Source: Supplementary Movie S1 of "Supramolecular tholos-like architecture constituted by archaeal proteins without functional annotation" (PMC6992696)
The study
The authors examine how two proteins from the heat-loving archaeon Pyrococcus furiosus assemble together: PbaA, a homolog of proteasome-assembling chaperones known to form a five-membered ring on its own, and PF0014, a protein without functional annotation. They combine high-speed atomic force microscopy (HS-AFM), native mass spectrometry, electron microscopy and X-ray and neutron scattering.

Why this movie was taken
It is part of the basic description of the complex in solution; other movies show PbaA alone, PF0014 alone and modified complexes. The purified recombinant complex, without added tag protein thioredoxin, lies on bare mica, the surface used for side views, in Tris buffer (pH 8.0, 150 mM NaCl) at room temperature, imaged in tapping mode. There are no cells and no fluorescent label; in HS-AFM images the colour scale normally reports height, brighter being higher (the paper gives no scale). Single panel, 12 frames, printed clock 0 to 3.3 s, about 0.3 s apart. Scale bar 10 nm.

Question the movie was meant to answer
What overall shape does the complex have in solution, and does that shape change over time?

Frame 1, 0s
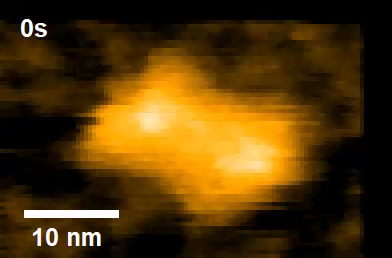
The particle on the mica is probably a single PbaA/PF0014 assembly, purified and imaged without cells or other partners. PbaA resembles proteasome-assembling chaperones, and earlier work showed that on its own it forms a five-membered ring. PF0014 has no assigned function, so how the two proteins fit together may offer a first clue to what they do. This experiment asks whether the complex has one defined shape in solution and whether it keeps that shape as thermal motion and the scanning tip act on it. Room temperature is far below the organism's growth range near 100 °C.

At this moment the complex lies as a two-lobed body. Two high points about 11 nm apart are joined by a slightly lower bridge, and the outline is indented on both sides between them. Each lobe extends roughly across the line joining the peaks, as two plates seen from the side would. I would guess that each lobe is a PbaA pentamer on edge, with PF0014 holding them together, but height alone cannot identify either protein, and two neighbouring particles could look similar. The roughly 25 nm overall length is inflated by tip width. One frame cannot show whether the lobes move; their staying together in later frames would favour one connected complex.

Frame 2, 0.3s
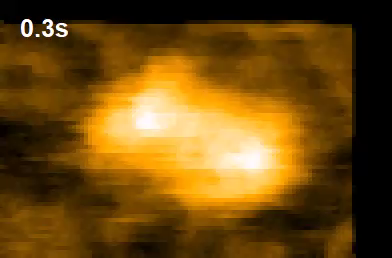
The complex keeps its two-lobed form over this first 0.3 s. The two high points stay about 11 to 12 nm apart along nearly the same axis, a difference of roughly one image pixel, and the lower bridge still joins them. The assembly has therefore neither come apart nor turned noticeably on the mica. This modestly favours one connected complex over two chance neighbours, although two particles stuck firmly to the surface could also hold still this briefly.

The whole particle reads higher, but so does the bare mica around it, so a shift in the height baseline explains most of this and the protein need not have swelled or stood up. The bridge looks fuller and the waist on one side shallower, probably for the same reason. Faster motions, such as subunits flexing within milliseconds, could still be occurring, because each image takes about 0.3 s to scan and would blur or miss them.

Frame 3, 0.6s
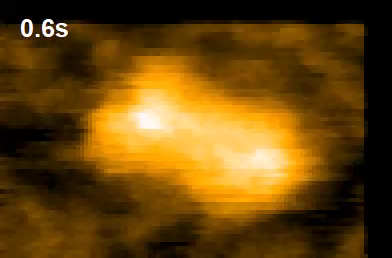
The complex stays joined, and the wider spacing of its lobes is better explained by sideways scan drift than by flexing of the link between them. The distance between the high points grows from about 11–12 to between 12 and 13 nm, with almost the same axis direction. The displacement is not confined to one lobe: it climbs steadily along the particle, from slightly under 1 nm one way at the far tip of the first lobe to nearly 2 nm the other way at the opposite end. The bare mica texture level with each end is displaced in the same sense and by about the same amount, as expected when drift during one scan shears a rigid particle together with its surroundings.

The bridge still connects the lobes, and the waist on one side is deeper again, which supports the earlier reading that its shallowness at 0.3 s was not a lasting change. The lower peak does not show lost subunits, because the nearby mica also reads lower. A thermal tilt of one lobe small enough to hide within this drift remains possible, but nothing here requires it.

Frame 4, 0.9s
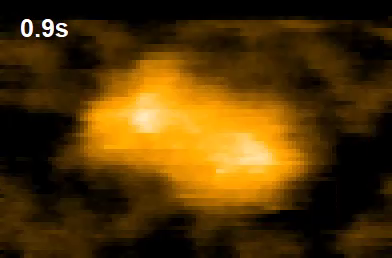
The complex stays in one piece, and its lobes return to about 12 nm apart, near their starting spacing, as the skew seen at 0.6 s partly undoes itself. The lobe that had appeared further out now has its summit about 1 nm further in, while the other moves back by less than 0.5 nm and the axis is unchanged. The mica texture reverses in the same way, a little in one direction level with the first lobe's tip and between 0.5 and 1 nm in the other direction around the second. This out-and-back change therefore belongs mostly to the scan and does not show a linkage that flexes and relaxes.

The second lobe's summit has become broad and uneven, with a shoulder toward the bridge, so its position is uncertain by about a nanometre. Subunits at its top could be wobbling under the tip, but one image cannot separate this from scan noise. Summits, bridge and surrounding mica all read lower, so subunit loss need not be invoked. The two-lobed architecture persists through 0.9 s.

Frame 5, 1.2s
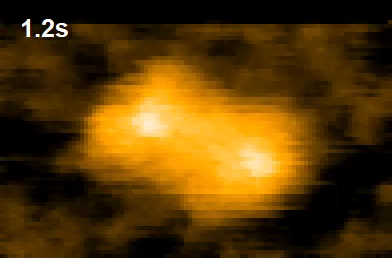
The complex holds its two-lobed shape, and its lobes neither approach nor separate. The high points remain about 12 nm apart along the same axis. Both lobes and their outlines shift together by less than 1 nm, as does much of the surrounding mica, so this is not one lobe moving against the other. The lobe whose summit looked broad and uneven at 0.9 s again has a compact peak. Its earlier spread was therefore brief, either a short wobble of that lobe under the tip or scan noise.

The bridge reads slightly higher and forms a more continuous ridge between the lobes. That fits protein linking them, but tip width can also fill a narrow gap, and the change is within the height flicker seen before. Staying joined at a steady spacing for 1.2 s adds modest support for one connected assembly, while slow lobe-to-lobe flexing remains unproven.

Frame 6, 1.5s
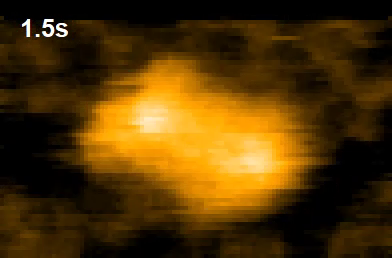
The complex remains one two-lobed particle, and the link between its lobes still holds halfway through the recording. The high points lie about 11.5 nm apart along almost the same axis, no more than about 0.3 nm closer than at 1.2 s, and no part of the particle is clearly displaced. Neither lobe has therefore approached its partner. Both summits are slightly broader, and one again has an uneven shoulder reaching toward the bridge, while its outer flank stays where it was. Slight rocking of that lobe, or subunits yielding under the tip, could spread the high region this way, but so could scan noise.

The far side of the other lobe looks more tapered than before. Its edge jumps between neighbouring scan lines, so this is not good evidence of a new conformation. The result supports a persistent overall architecture whose fluctuations, if any, stay below a nanometre over this interval.

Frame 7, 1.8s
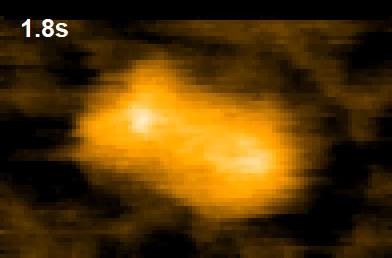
The complex stays joined, and its lobes read further apart, at just over 12 nm instead of about 11.5, but the mica shows that scan drift accounts for this. The lobe with the compact summit has its peak about 1 nm, and the part extending across the long axis more than 1.5 nm, further outward, whereas its partner's summit stays put and remains broad and uneven on the bridge-facing side.

This could look like a swing of the whole lobe about the linking region. However, the displacement changes steadily along the particle and reverses sign at its opposite end, and the bare mica level with each end shifts by a similar amount in the same direction. The particle and its surroundings have been skewed together, as they were at 0.6 s. The complex thus keeps its extended two-lobed form through 1.8 s, and no swing of one lobe against the other is needed to explain the images.

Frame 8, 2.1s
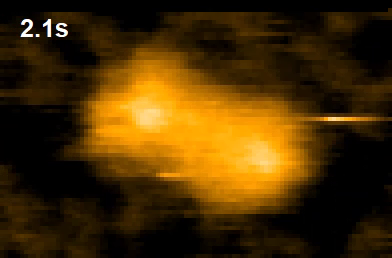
The complex still holds its two lobes together along the same axis after 2.1 s, with the high points at one of their widest readings, about 12.5 to 13 nm. The skew present at 1.8 s persists, so the extra half nanometre or so is probably drift and not an opening of the link. Both summits, and the outer edges of both lobes, shift the same way by roughly 1 nm, and the mica moves in much the same way, so one lobe is not swinging against its partner. The summit that had been broad and uneven since 1.5 s is compact again. Both peaks, the bridge and the darker mica all read lower, so a baseline drop explains most of the lower summits. The flank of one lobe beside a waist also reads lower, but the bridge remains continuous.

A bright streak beside one lobe, and a fainter one at the waist, each occupy about one scan line. They could be tip instability or a loose molecule touched for milliseconds. With both lobes intact, they are not evidence that a subunit has left.

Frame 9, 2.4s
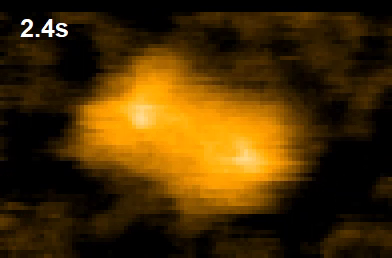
The complex remains a single two-lobed particle, and the nanometre-scale change in this frame is drift and not bending. The summits are closer, just under 12 nm instead of nearly 13, in the middle of the range seen so far. Both moved in the same direction, one by under 1 nm and the other by nearly 2. The shift is negligible at the first lobe's far tip and reaches about 2 nm at the opposite end of the particle, and the mica texture around that end moves by a similar or slightly larger amount. A rigid assembly recovering from the skew that had widened its spacing at 1.8 and 2.1 s would look like this.

The streaks are gone and the flank beside the waist has regained height, so neither marked a lasting loss of protein. The outer edge of one lobe is ragged from line to line, probably because of poor tip tracking, though rapid subunit motion could contribute. The bridge still links the lobes after 2.4 s.

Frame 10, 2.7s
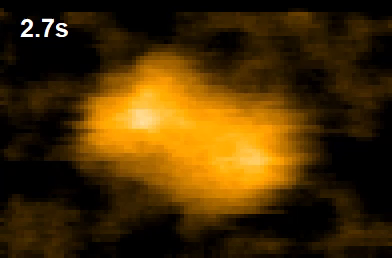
The complex stays joined in its two-lobed form and barely moves, so the skew released at 2.4 s has not returned. The whole particle shifts the same way by only 0.2 to 0.5 nm, along with the mica, leaving the summits about 12 nm apart on nearly the same axis. Such an even shift is drift or a tiny slide of the intact particle, not bending between the lobes.

One lobe loses part of the low outward extension it showed beside the mica at 2.4 s, as that edge moves in by 0.5 to 1 nm, slightly more than its summit. A peripheral segment could be moving there, but the edge is uneven between scan lines, so poor tip tracking is as likely. The same lobe's high region spreads toward the bridge and also somewhat across the long axis. The lobe body as a whole runs across that axis, roughly parallel to its partner, which is consistent with a plate on edge, though not proof of one. The bridge remains continuous.

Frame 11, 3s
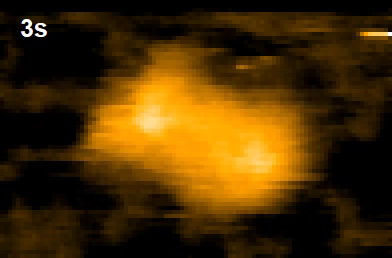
The complex stays joined as a two-lobed particle after 3 s, with no clear bending or opening. Both summits, and nearly every part of the particle, shift the same way by 0.5 to 1 nm, so their spacing of about 11.5 to 12 nm remains within the established range. The first lobe's outer edge moves in by a similar amount to its summit, as expected if the particle or image shifted together, so the 2.7 s hint of a separately moving peripheral segment finds no support here.

That lobe's low extension across the long axis reaches slightly further from the bridge. A subunit leaning outward could do this, but one such change is within the flicker of this thin margin. Both lobes' high regions now run partly across the axis, again compatible with plates on edge.

Short single-line streaks reappear over the mica, one near the waist, without visible loss from either lobe. Tip instability or a briefly touched loose molecule explains them better than dissociation.

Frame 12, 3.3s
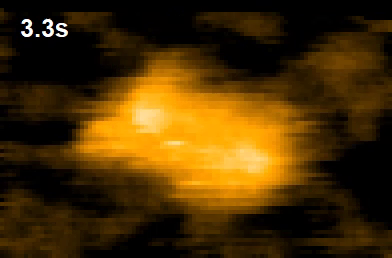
The complex ends the recording as one extended, two-lobed particle, with no visible separation or lasting bend. Both summits shift the same way by about 0.5 nm, leaving their spacing near 11.5 nm and the axis almost unchanged. The mica texture hardly follows. The intact complex may therefore have slid slightly on the surface, although the step is only about one image pixel.

The first lobe's extension across the axis pulls back, so its lengthening at 3 s was probably flicker. The other lobe's outer flank becomes ragged, its high region again stretches back toward the bridge, and a one-line high spot appears on the bridge. Poor tip tracking explains the ragged edge and the single line best, though subunits flexing within milliseconds could contribute.

Across 3.3 s, this particle behaves as a persistent dumbbell-like assembly, and most of its apparent changes in spacing are shared with the mica as drift. Paired PbaA rings joined by PF0014 remain my guess. One mica-bound particle at room temperature cannot identify the lobes or exclude faster or slower motions in free solution.

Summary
PbaA, a chaperone homolog, forms a pentamer on its own and was not found to bind the mature 20S proteasome (PMC3605417). Here one PbaA/PF0014 assembly probably lies on its side, without cells, substrate or known partners. The complex is two-lobed at 0 s, with high points about 11 nm apart joined by a lower, continuous bridge. My guess is that two PbaA rings on edge form the lobes and PF0014 links them, but height cannot identify either protein.

The complex neither splits nor folds over 3.3 s. Its lobe spacing reads 11–13 nm, widest at 0.6 and 1.8–2.1 s. At 0.6, 1.8 and 2.4 s the displacement changes steadily along the particle, and the bare mica moves with it, so scan drift shearing a rigid particle explains the main changes. Allowing for that skew, the spacing stays near 11.5–12 nm. The 3.3 s particle still matches the first. Contacts within it therefore withstand repeated tapping, while any flexing is below about a nanometre and unproven.

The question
The complex has an elongated, dumbbell-like outline in side view, and this shape does not change lastingly over 3.3 s. The movie answers the question partly. The frames at 0, 0.9, 1.8, 2.4 and 3.3 s all show two lobes, a bridge and nearly the same axis. Spacing changes of 1–1.5 nm largely follow drift of the mica, so they do not establish bending. This is one adsorbed particle, seen at room temperature every 0.3 s. It cannot give the three-dimensional shape, subunit numbers or the behaviour of freely tumbling complexes, nor alone firmly exclude two adjacent particles. The paper's movie of the related complex with shortened PbaA makes chance neighbours less likely: there, three dumbbells with peaks about 10 nm apart move and turn while each keeps its two lobes together. Many particles and solution scattering are still needed.

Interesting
First, both lobes extend about 12 nm across the long axis in roughly parallel directions in every frame, close to the 11–12 nm outer width of a ring in the paper's movie of PbaA alone. The complex may hold two facing plates in register, which would suit a paired-ring assembly. I am moderately confident of the pattern, less of its cause, because tip width inflates both sizes and drift can skew the angle. Scanning at several angles and averaging electron microscopy side views would test it.

Second, the bridge stays continuous but lower than the lobes. PF0014 could form a narrower or hollow connector, possibly enclosing a space, but AFM sees only the upper surface and the tip fills gaps. Confidence is low. Neutron scattering with one protein deuterated, or cryo-EM, could locate PF0014 and any cavity.

Third, one lobe's summit repeatedly spreads toward the bridge (0, 0.9, 1.5–1.8 and 3.3 s) and sharpens between (1.2, 2.1–2.4 s) without the particle breaking. Top subunits or flexible tails may move faster than imaging. Confidence is low, since tip noise looks similar. Faster line scans, lower force and tail-truncated proteins would help, as would solution measurements near 90 °C.

